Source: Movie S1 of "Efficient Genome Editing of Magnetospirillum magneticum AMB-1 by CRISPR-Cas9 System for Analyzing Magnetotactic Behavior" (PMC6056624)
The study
The authors adapt CRISPR interference and CRISPR-Cas9 editing to a magnetotactic bacterium, which carries intracellular magnetic crystals (magnetosomes). They repress or delete amb0994, a gene for a chemoreceptor-like protein, and test magnetosome formation and swimming in magnetic fields.

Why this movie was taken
It is the control for the knockdown strain. The cells carry the dCas9 plasmid without a guide RNA, so amb0994 is not targeted. Live swimming cells appear bright on a dark background; no fluorescent marker is mentioned. Single panel, 40x objective, recorded at 33 fps; playback speed is not stated. A 1 mT field is reversed during the recording, without shielding the geomagnetic field. Red and blue arrows give field direction (B). Coloured lines are trajectories of individual cells, added by the authors. Scale bar 10 µm; no clock.

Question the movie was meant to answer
How do control cells swim before and after the magnetic field is reversed, and what paths do they follow?

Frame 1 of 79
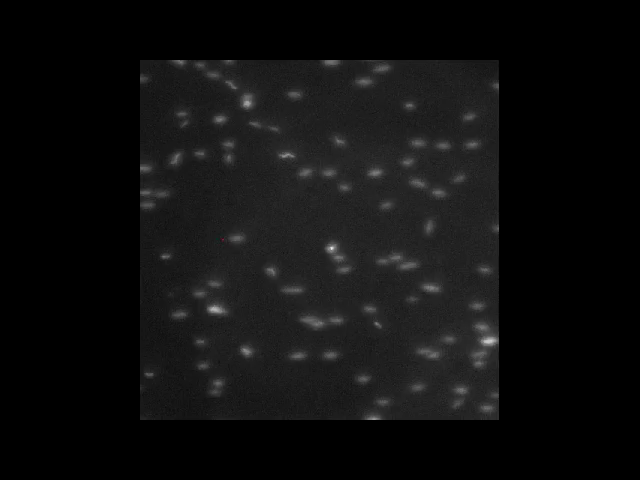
These are *Magnetospirillum magneticum* AMB-1 cells, helical bacteria that, as known from other work, carry a flagellum at each pole and a chain of magnetite-filled magnetosomes held along the cell axis by the actin-like filament MamK. The chain makes each cell a compass needle: the field exerts a torque that turns the body, while the flagella supply the thrust. The field therefore sets the swimming axis, and motor rotation sets which way along it a cell travels. Amb0994, a chemoreceptor-like protein, is thought to link magnetic sensing to the motors. Here dCas9 has no guide RNA, so amb0994 should be expressed normally, and reversing the 1 mT field will test how cells with an intact pathway turn.

At this moment most cells lie with their long axes nearly parallel, which fits magnetosome chains already aligned by the field, although blur from swimming could exaggerate their elongation. The sharpest cells show the zigzag of the spirillum helix. A minority lie oblique or nearly perpendicular to the rest; these are possibly weakly magnetic, stuck to the glass or in mid-turn. The compact bright cells may be tilted end-on or clumped. One frame shows a shared axis, but not polarity or swimming direction.

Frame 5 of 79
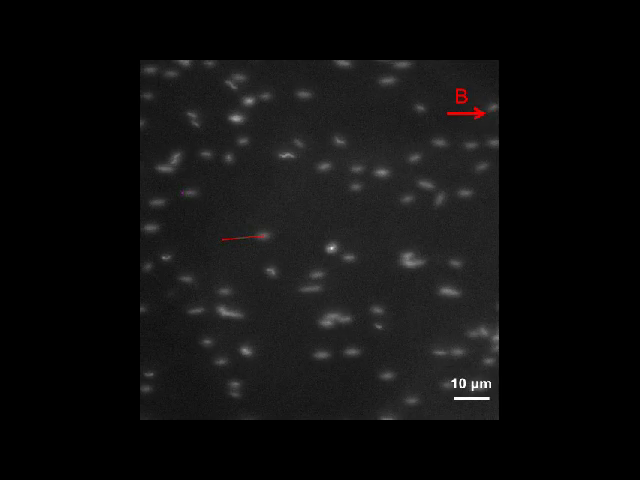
The flagella are now visibly driving most cells along the axis set by their magnetosome chains, and nearly all in one sense. With the field arrow now shown, about 60 of the swimmers that can be followed travel with B; the cell with the longest track advances about 7-8 µm on a nearly straight path. Only three or four swim the opposite way along almost the same axis, and they are at least as fast. AMB-1 relatives are described as axial swimmers that go both ways along the field (PMC3861366), so the field alone need not fix the sense of travel; here most cells evidently share both magnetic polarity and the pole that leads. The few antiparallel cells may have opposite magnetic polarity or be running their motors in the other sense, and no reversal in this interval tells these apart.

The off-axis minority is mixed. One nearly perpendicular cell swims steadily along its own tilted body, so it is motile but poorly aligned, probably with a weak or incomplete chain. Several sharp, zigzag cells stay put and are probably stuck to the glass, while a short one pivots in place, as if tethered. The field has not yet reversed.

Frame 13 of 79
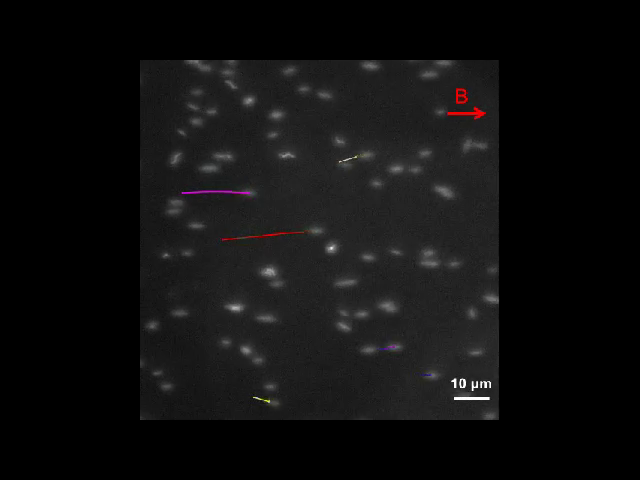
With the field unchanged, the cells keep running smoothly. The two cells with the longest tracks each advance another 14-17 µm along B on nearly straight paths, while some neighbours on the same axis cover only about 5-6 µm. Since the field supplies torque but essentially no pull, this spread probably reflects differences in flagellar thrust or drag near the glass.

One cell swimming against B enters a crowded group and appears to emerge on the far side, still on course, having covered about as much ground as the fastest with-B cells. The group then spreads apart, so these cells were overlapping in view at different depths rather than clumped. The steeply tilted swimmer also travels about 17 µm along its own body axis without turning toward B, strengthening the case for weak magnetic alignment rather than poor motility. The stationary zigzag cells hold their angles, as expected if stuck. I see no clear run reversal among the cells I can follow.

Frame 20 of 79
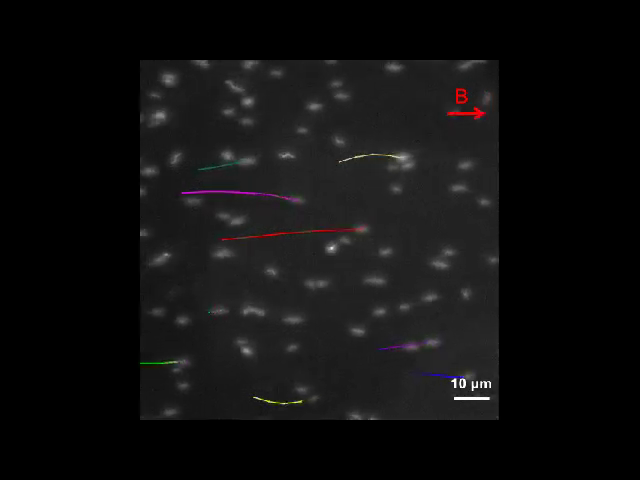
Thrust stays steady while the magnetosome chains hold most cells loosely to the field axis, so swimmers wander around B instead of running exactly along it. The two longest-tracked cells cover another 13 µm or so at about their earlier pace. One runs almost straight, whereas the other gradually bends away from B. Two more with-B swimmers arc from one side of the axis to the other without stopping. Thermal wobble, drag near the glass or uneven thrust from the two flagella could each bend a path, with magnetic torque probably limiting the deviation.

Cells swimming against B remain equally vigorous. One covers about 15 µm past a stationary bright cell, while another moves obliquely and crosses a with-B cell, neither being stopped. The nearly perpendicular swimmer travels about 14 µm still poorly aligned. The stationary zigzag cells remain in place, and I see no clear run reversal. B is unchanged, so this is still pre-reversal baseline.

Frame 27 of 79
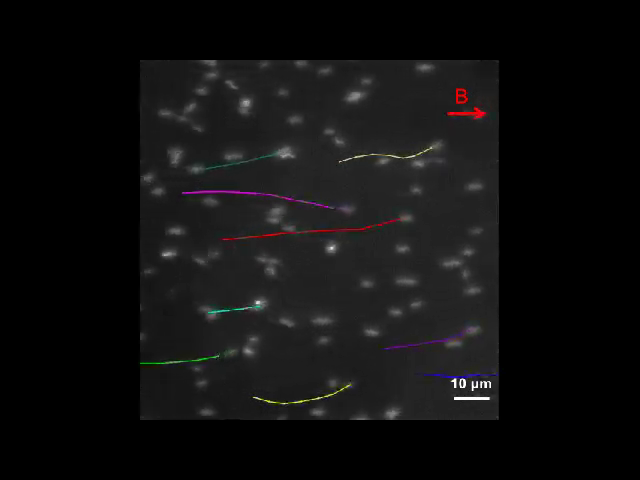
Magnetic torque keeps the swimmers near the field axis, but individual cells now hold courses some 10-25° off B. The long-tracked cell that had run nearly straight veers to one side while still covering about 12 µm. The other keeps its opposite tilt over about 14 µm, and a third weaves into an S-shaped path. The swimmers as a group still head within a few degrees of B and their bodies stay as well aligned as before, so a flow carrying all cells or a change in field direction is unlikely for most of this interval. In a well-aligned cell, thermal wobble at 1 mT should be only several degrees and quickly corrected. Sustained tilts therefore point more to weak or imperfectly axial magnetosome chains, off-axis thrust or drag near the glass.

A cell swimming against B leaves the side of a stationary bright cell and covers about 16 µm, crossing a with-B swimmer's earlier path. Another with-B cell overlaps a stuck zigzag cell, which stays put. A nearly perpendicular cell advances only about 5 µm. I still see no clear run reversal, and B is unchanged.

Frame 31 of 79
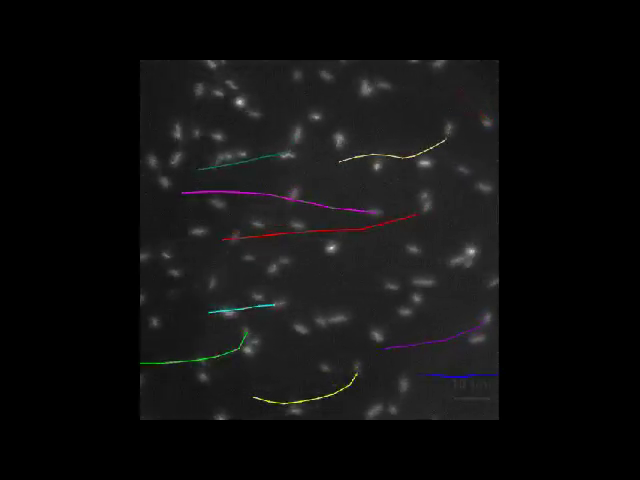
Many cells are now swinging off the old axis together, which is what magnetosome chains do when the field is reversed and torque starts pulling each compass needle round. The arrow fades without a replacement, so the new direction is not yet marked, but a simultaneous response across the field is hard to explain by chance wobble. Several with-B swimmers bend sharply, and some bodies end nearly perpendicular to their earlier course. They advance about 5-7 µm while curving, so these are forward-swimming turns rather than flagellar reversals that back the cell up.

The sustained tilts seen earlier probably matter now: these swimmers turn further toward the side they already leaned to. Torque nearly vanishes in an exactly opposed chain, which may explain why one long-tracked cell, lying almost on the axis, continues about 8 µm nearly straight. A bright stationary cell stays put, as if stuck. Passive torque alone could produce these turns, so they do not reveal Amb0994's contribution.

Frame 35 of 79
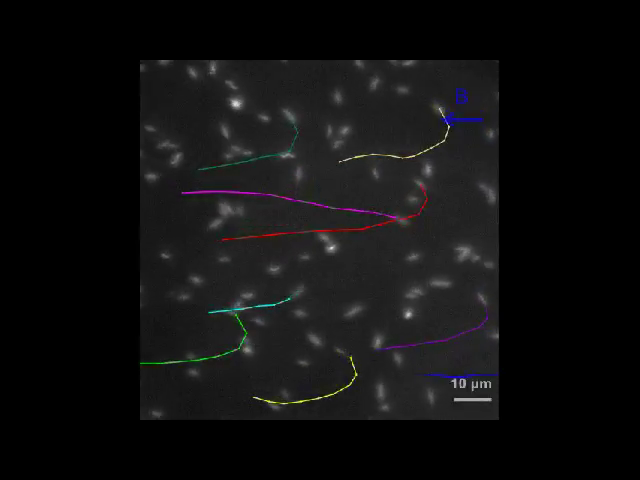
The reversed field is now marked, and its torque has carried most tracked swimmers past perpendicular into U-turns. Six of them now head obliquely along the new B, roughly 25-55° beyond broadside, each having covered about 5-8 µm without an evident stop. Bodies swing round with their paths, so the same pole probably still leads: the magnetosome chain steers while the flagella keep pushing, with no sign of a motor switch.

Timing varies between cells. One late turner only starts to bend away from the old axis, and the long-tracked cell noted earlier swims another 7 µm or so nearly along its old course, probably because torque is weak while its chain is almost opposed to B. The six tracked turns share one rotational sense, consistent with earlier leanings, but several untracked swimmers are turning the other way at the same time. A common transverse field therefore cannot be the main guide; AMB-1 has been described as turning left or right at random in such tests (PMC3861366). The stuck zigzag cell beside one track keeps its angle, anchored against the torque.

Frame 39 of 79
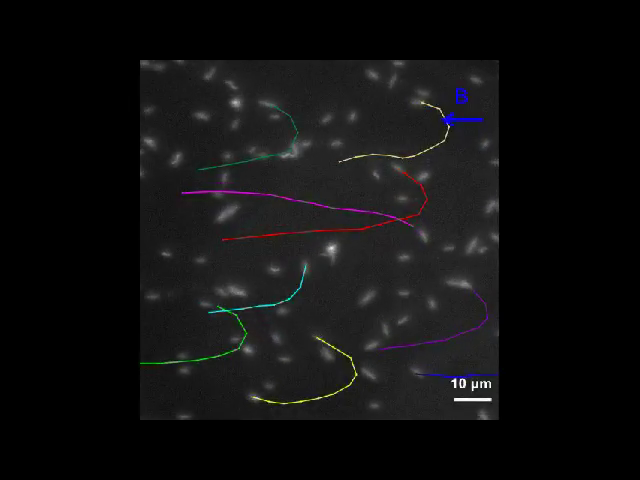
Magnetic torque is finishing the U-turns while the flagella keep pushing. The six leading tracked swimmers relax toward the reversed B, and the best aligned are now only about 10-20° off it. Each advances roughly 6-8 µm, with no visible pause. Turning slows as expected, since torque weakens again near alignment.

The late turner has now swung almost broadside. The long-tracked cell whose chain was nearly opposed to B finally bends steeply, but to the side opposite the others, the side it already leaned toward. Among the tracked cells this favours initial lean over a shared transverse field; among untracked swimmers the larger leans also predict the side, but small ones often do not, so thermal wobble probably decides for nearly opposed chains. An untracked cell near the purple track's start rotates in the opposite sense to the leading six, from steep to about 35°, while barely advancing, so torque can turn a body without much swimming. A compact bright neighbour elongates as it turns, probably settling from end-on into the focal plane.

Not every swimmer turns: one already moving against the old B runs straight on, and so now travels with the reversed field. Its chain may be too weak to be flipped.

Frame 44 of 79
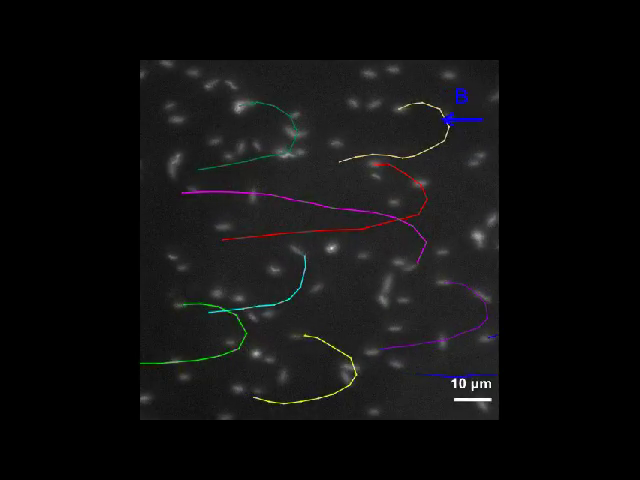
Most tracked swimmers have completed their U-turns: magnetic torque has brought five into near alignment with the reversed B, while their flagella carry them another 6-9 µm or so without an evident pause. The cream-tracked cell curves past the axis and now points some 20-25° to its other side, and several others pass it by about 10° in the sense they were turning. At this scale viscosity prevents inertial overshoot, so off-axis thrust, wall drag or a chain not quite parallel to the swimming axis probably bends their paths.

Late turners follow the same sequence. The magenta-tracked cell passes broadside and heads obliquely back, making a mirror-image turn, while the cyan-tracked cell has just passed broadside. The blue-tracked swimmer re-enters the field about 10 µm to the side of its outgoing path, having turned out of view. The barely advancing cell near the purple track's start has rotated nearly onto the axis.

The slowest response comes from a conspicuously long cell. It has kept almost to its old course since before the reversal, overlaps the purple-tracked swimmer as they pass, and then separates, only now bending some 35° off the axis. Rotational drag rises steeply with cell length, whereas magnetic moment showed no obvious dependence on length in AMB-1 (PMC3861366), so a long cell should turn slowly; a nearly opposed chain would delay it too.

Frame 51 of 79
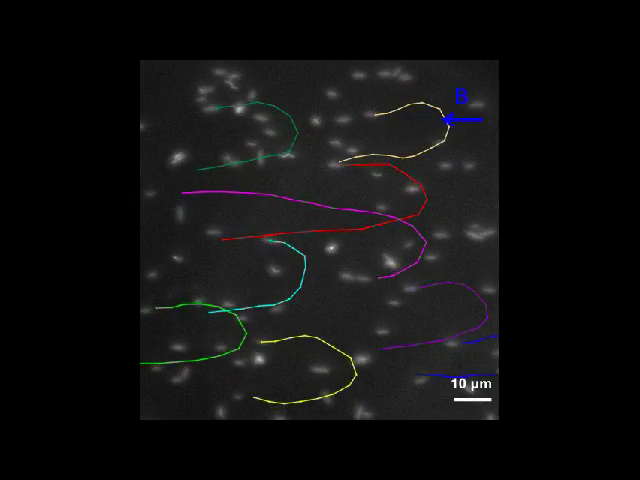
Magnetic torque has now brought the last two tracked late turners round: the cyan- and magenta-tracked cells go from about broadside or steeply oblique to within about 10-15° of the reversed B, swimming about 10-11 µm forward on the way. The others cover roughly 6-12 µm, mostly in near-straight runs. The cream-tracked cell bends back toward the axis, as expected if torque corrects its drift.

The return paths lie about 12-19 µm to the side of the outgoing ones. The late turners fall within this range despite their delay, so a nearly opposed chain seems to postpone the turn without making it much wider. In passive models, width depends on swimming speed and on magnetic torque relative to rotational drag, so similar widths suggest a similar balance across these cells.

The population has followed: roughly 25-30 swimmers now travel with the reversed B, while about five to nine still run along the old direction, some straight for 15 µm. Several others swim nearly broadside, including two going opposite ways by about 10 µm each. These may be slow turners or cells with weak or incomplete chains. Stuck zigzag cells keep their angles.

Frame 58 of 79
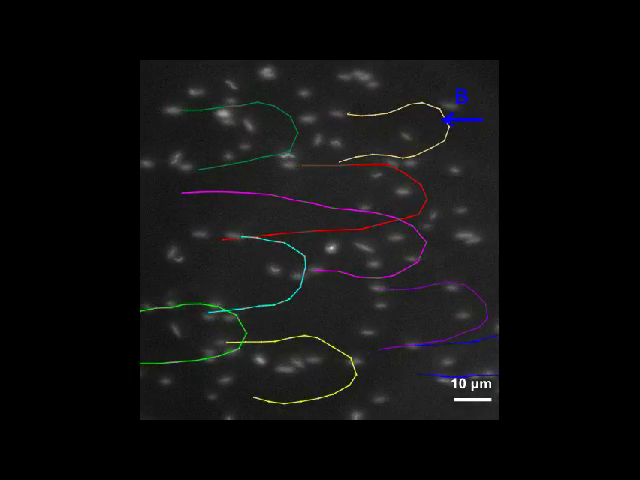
Swimmers have settled into a new steady state: magnetosome chains hold the tracked cells mostly within about 10° of the reversed B, and the flagella carry those still in view another 9-15 µm without an evident stop. Across the population about 40 swimmers now move with B and only a handful against it, much the same bias as before the reversal but pointing the other way. That is what passive rotation predicts: turning the chain turns the leading pole with it, so cells keep their sense of travel relative to B without any motor switch. The cream- and magenta-tracked cells still weave gently, so alignment remains loose. The magenta-tracked cell is among the fastest, as it was earlier, which suggests that its vigorous thrust survived the turn.

The poorly aligned minority shows that magnetic response is graded. One near-perpendicular swimmer inside the dark green loop covers about 9 µm while its body slowly leans toward B, to roughly 60-70° off it. This fits a weak chain, although wobble or wall drag could also turn it. Another moves about 10 µm in the opposite sense, still nearly broadside, until it overlaps a stationary cell.

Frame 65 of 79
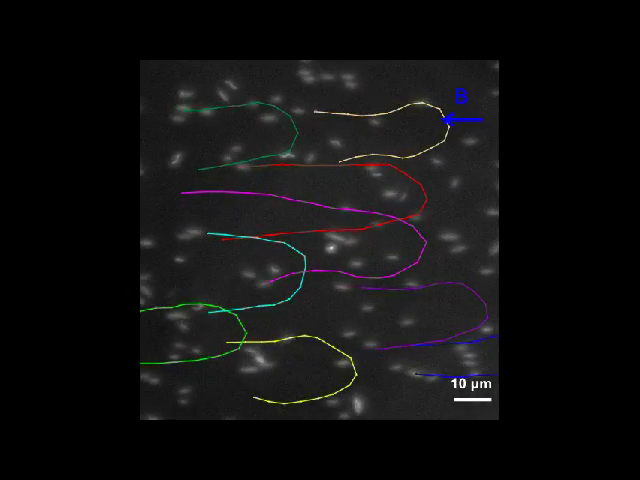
Magnetosome chains and steady flagellar thrust maintain the new swimming state, with no tracked cell backing up. The cream-, cyan- and purple-tracked cells advance about 9-11 µm, while the red- and magenta-tracked cells cover about 12-14 µm, so the spread in speed persists. The magenta-tracked cell bends roughly 20° off B as it passes a stuck zigzag cell. Contact or drag from that neighbour could deflect it, but a swimmer just ahead passes the same cell almost straight, and the magenta-tracked cell was already weaving.

Weakly aligned cells still swim well. The one inside the dark green loop travels about 11 µm, crossing that track with its body still tilted some 50° from B. The other broadside swimmer emerges from its overlap with the stationary cell and leaves obliquely, now with a component along B, so it was not trapped. Its turn fits slow magnetic torque on a weak chain, though the encounter itself could also have rotated it.

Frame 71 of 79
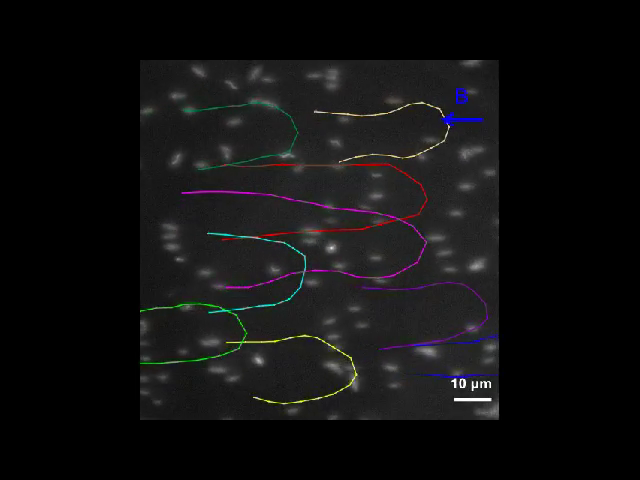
The magnetosome chains keep correcting courses while the flagella push steadily. The magenta-tracked cell, which had bent about 20° off B near the stuck zigzag cell, swings back nearly parallel to B and covers about 12 µm without slowing. The field thus restores heading after a deflection, whatever caused it, and no motor switch is needed. The red- and purple-tracked cells also continue along B, by about 11 and 8 µm. A neighbour draws level with the slower blue-tracked swimmer, so thrust or drag still differs among aligned cells.

The poorly aligned swimmer that crossed the dark green track moves another 9 µm or so, and its tilt falls to roughly 40-45°. This continued slow turn toward B favours weak magnetic torque over random wobble, though wall drag remains possible. By contrast, a cell crossing the yellow track advances about 5 µm along its body while still almost perpendicular to B, so motility persists even where magnetic alignment is poor.

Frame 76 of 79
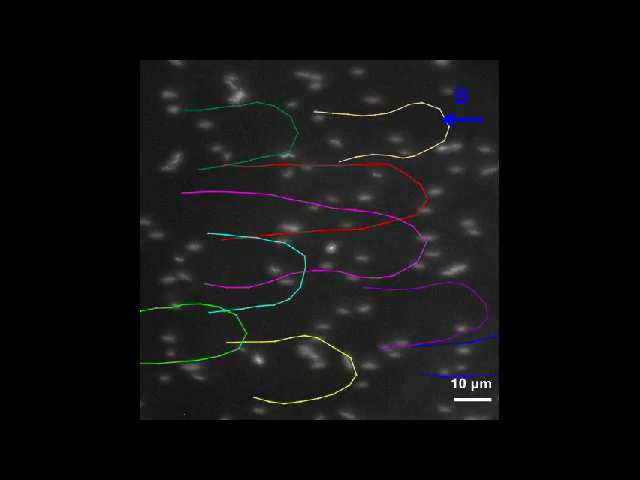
The cells remain in the post-reversal state: magnetosome chains hold a loose axis, and steady flagellar rotation sets each cell's sense of travel along it. Near the middle of the lower half, an initially oblique swimmer moves about 10 µm against B and straightens toward the axis. It overlaps a slow with-B cell, which advances only about 3 µm, and the two separate on their original courses. They probably passed at different depths, and neither needed to reverse its motor. Since this cell travels opposite to its neighbours even after turning time has passed, late turning is an unlikely cause; opposite magnetic polarity or motor sense remains possible.

The magenta-tracked cell covers roughly 9 µm and swings about 15° to the other side of B, so its correction was followed by renewed weaving rather than tight alignment. At the yellow track, the steep swimmer moves another 5 µm along its body with little turning, consistent with a weak chain.

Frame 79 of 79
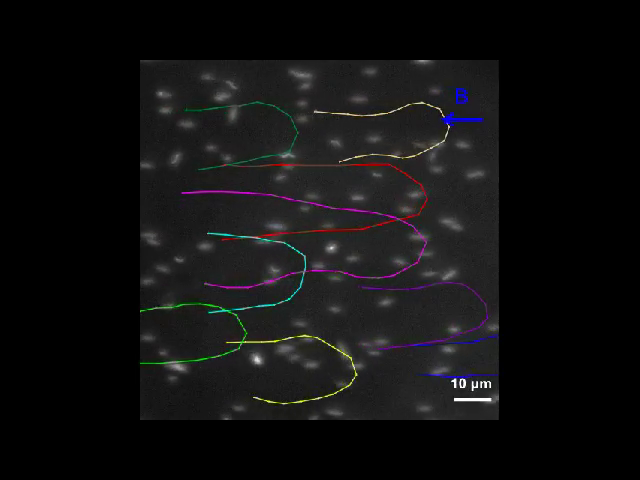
Swimming remains in its post-reversal steady state, with magnetosome chains holding most cells near the axis and flagella pushing them along it. About ten swimmers move with B for each one against it. With-B swimmers typically advance about 4-6 µm with little turning. The cell that had been moving against B covers about 6 µm and leaves its slow with-B neighbour, which gains only about 2 µm. Swimming against B therefore carries no speed penalty in this cell, and overlap did not stall it.

In the crowded group above the dark green track, a nearly perpendicular swimmer moves some 4-5 µm clear of its neighbours without turning toward B, probably because its chain is weak. The steep cell at the yellow track advances about 3 µm, likewise uncorrected.

Overall, tracked control cells answered field reversal with smooth forward U-turns and no clear motor reversal. Passive torque plus continuous thrust can account for these paths, so any Amb0994 contribution must come from comparing turns with those of the knockdown.

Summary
In these AMB-1 control cells, the magnetosome chain acts as a compass needle that turns the body, while flagella supply the thrust. Through about frame 27, some 50-60 swimmers ran loosely along B, only about five swam against it, and a few swam or sat off-axis. By frame 27 several tracked swimmers leaned 20° or more to one side. Alignment across the field began to break up at frames 28-29 and was lowest near frame 35, when most tracked swimmers were past broadside under the reversed B. Five were nearly aligned by frame 44, the two late turners by frame 51, and an untracked long cell was only then bending. Bodies rotated with their paths and I saw no pause or backing up. From frame 58 to 79 the cells swam along the reversed B with gentle weaving, again about ten with B for each one against it. Stuck, weakly aligned and straight-running cells remained exceptions.

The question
Before reversal, the tracked control cells swam along B in nearly straight to gently wavy runs (frames 5-27). After reversal they made smooth U-turns (frames 31-51), then swam back along the new B (frames 58-79), with return paths roughly 12-20 µm to the side near the turns. The blue-tracked cell turned out of view.

The movie has no clock, but the median swimmer covers about 1.4 µm per frame. If each frame is 1/33 s, that is about 45 µm/s, matching published AMB-1 speeds of 44 µm/s (PMC11293504, PMC3861366). On that reading most tracked turns took about 0.5 s. Published drag and magnetic moment for AMB-1 (PMC3861366) give a relaxation time near 0.1 s at 1 mT, which predicts a turn of this duration and about 15 µm wide. Passive torque is therefore enough. The authors' tracks show mainly one turning side, whereas untracked cells turned both ways. The knockdown movie also shows most swimmers making U-turns and travelling with B before and after; turn durations in the few cells I could follow overlapped, so I cannot assign Amb0994 a role.

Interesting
First, what chooses the turning side? Tracked cells turned toward the side they leaned to, and the magenta-tracked cell, leaning the other way, turned late in mirror image. Among all cells I could follow, larger leans predicted the side but small ones did not. The delay fits weak torque on a nearly opposed chain. Confidence is moderate. Repeat with the geomagnetic field cancelled and relate lean to turn side and delay.

Second, the sense of travel is strongly biased with B and survives the reversal, yet a few cells swim against it throughout (frames 1-79). At least one against-B swimmer ran straight through the reversal without turning, and another entered soon after it and ran straight against the new B. Mixed polarity alone should still give U-turns, so some of these probably have little magnetic moment. I am confident of the behaviour but not the cause. Follow individual cells through repeated reversals with labelled flagella.

Third, turning rate is graded. One motile cell stayed nearly broadside and only slowly turned toward B (frames 51-71), and the long cell lagged all tracked ones. Weak or disordered chains, and higher rotational drag in long cells, could explain this; wall drag is an alternative. Measure turning rate against cell length and field strength away from surfaces, then image the same cells' chains by electron microscopy, with plasmid-free cells for comparison.

